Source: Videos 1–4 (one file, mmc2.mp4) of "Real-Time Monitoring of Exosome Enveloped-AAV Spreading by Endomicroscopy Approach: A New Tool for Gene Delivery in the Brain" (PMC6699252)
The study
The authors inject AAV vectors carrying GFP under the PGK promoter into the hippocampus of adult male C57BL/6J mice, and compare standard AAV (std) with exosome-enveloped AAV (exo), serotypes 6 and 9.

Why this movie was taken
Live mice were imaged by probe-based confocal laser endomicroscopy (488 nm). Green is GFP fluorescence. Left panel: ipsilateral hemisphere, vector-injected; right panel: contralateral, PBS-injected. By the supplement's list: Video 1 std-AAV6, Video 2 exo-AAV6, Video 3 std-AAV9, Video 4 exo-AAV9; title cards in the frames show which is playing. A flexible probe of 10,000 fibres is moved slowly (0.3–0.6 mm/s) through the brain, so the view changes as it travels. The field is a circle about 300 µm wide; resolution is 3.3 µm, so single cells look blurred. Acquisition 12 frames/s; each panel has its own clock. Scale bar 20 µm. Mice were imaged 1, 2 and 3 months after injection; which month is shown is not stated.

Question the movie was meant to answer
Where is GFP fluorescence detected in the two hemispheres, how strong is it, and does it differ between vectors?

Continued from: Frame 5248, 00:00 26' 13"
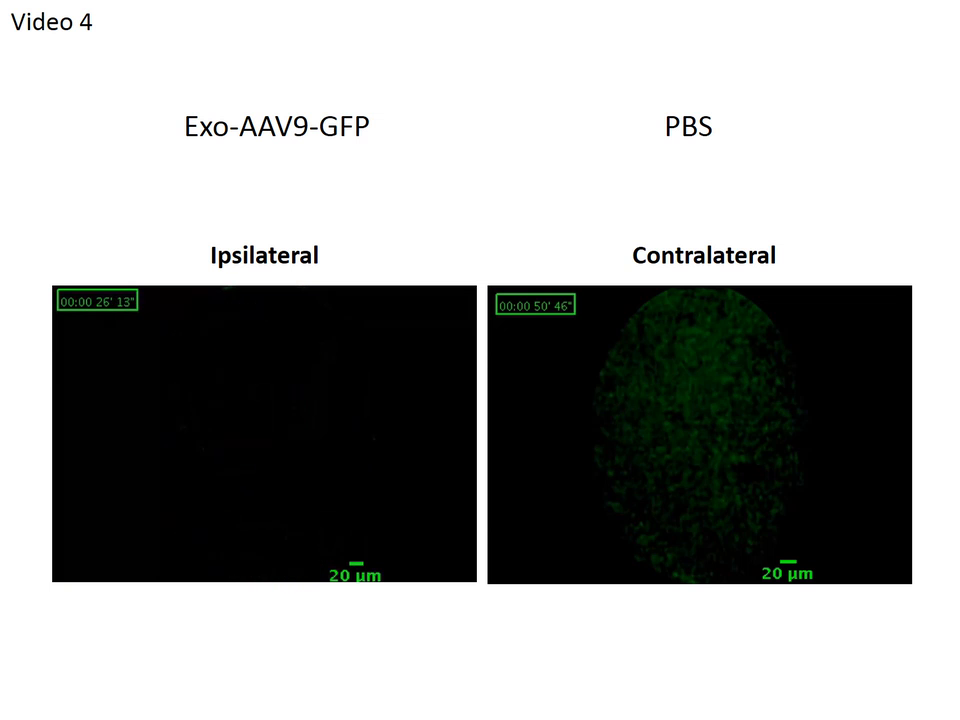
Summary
AAV delivers the GFP gene to hippocampal cells, where the PGK promoter drives expression in neurons or glia. Expression was established weeks earlier, so the second-scale changes reflect probe travel, tissue movement, contact or depth, not cells making or losing GFP. Signal repeatedly vanishes and returns within about a second.

In the std-AAV6 injected hemisphere, densely fluorescent, often saturated tissue fills most of the field by 20.9 s, disappears, and returns as a band at 38.6–52.0 s. After more than five further losses and returns, only small spots remain by 1 min 48 s. Its PBS side shows a few spots within little more than one field over 46 s.

With exo-AAV6, the injected side stays broadly fluorescent for nearly 20 s, and contralateral grains and spots recur until 1 min 29 s. The std-AAV9 clip shows haze and somata-sized spots on the injected side, and a hazy contralateral territory from 13.6 to 24.0 s. With exo-AAV9, packed probable somata appear on the injected side at 4.8–13.9 s and 17.6–25.5 s. Its contralateral signal is near-saturated and streaky at 25.4 s, lost at 33.4 s, back as sparse spots and strips from 34.0 to 48.6 s, and only dim background-like grain at 50.5 s.

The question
Partly. Strong GFP-like fluorescence appears in the injected hemisphere in all four clips. Contralateral fluorescence is sparse with std-AAV6 (0 and 46.5 s), but widespread at times with exo-AAV6 (29.5 and 59.3 s), std-AAV9 (17.3 and 24.0 s) and exo-AAV9 (13.9 and 25.4 s). This fits GFP or vector crossing the midline along the axons of CA3 pyramidal and mossy cells [PMC6716454]. However, one mouse study found no transport of standard AAV6 or AAV9 from hippocampal injections [PMC3785459], and no uninjected animal is shown to exclude autofluorescence.

The movie cannot rank the vectors. Month and gain are not stated, saturation hides intensity, probe paths differ, and the std-AAV6 contralateral probe sampled little tissue. The std-AAV9 injected-side clip opens on the final exo-AAV6 view, so its identity is doubtful. In both exo clips the two hemispheres also carry different fibre patterns, so they were probably recorded with different probes or settings.

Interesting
First, transduced tissue forms curved bands beside dark cores (std-AAV6, 38.6–48.3 s; exo-AAV9, 11.5–18.8 s). These could be granule or pyramidal layers, but their outer edges follow the rim of the probe field, so partial contact is the simpler reading. Confidence in a layer is low. Sections stained for GFP, NeuN, Prox1 and GFAP would show whether layers express GFP preferentially.

Second, contralateral texture varies: separate spots with exo-AAV6 (59.3 s), but parallel streaks with exo-AAV9 (25.4 s). Spots could be retrogradely transduced somata and streaks GFP-filled commissural axons. Confidence is low; motion could smear grains into streaks. Vector-genome in situ hybridization with GFP staining would separate the two, since axons filled from the injected side need no vector genomes in contralateral nuclei.

Third, small isolated spots occur in both std-AAV6 hemispheres: about 4–5 µm on the injected side (1 min 48 s) and 5–10 µm on the PBS side (46.5 s). They could be lipofuscin, which is already visible under 488 nm light in the cortex of three-month-old mice [PMC10624656], or cut processes or debris. I am fairly confident they are not reliable evidence of transduction alone. Uninjected mice, spectral imaging and GFP antibody would test this.

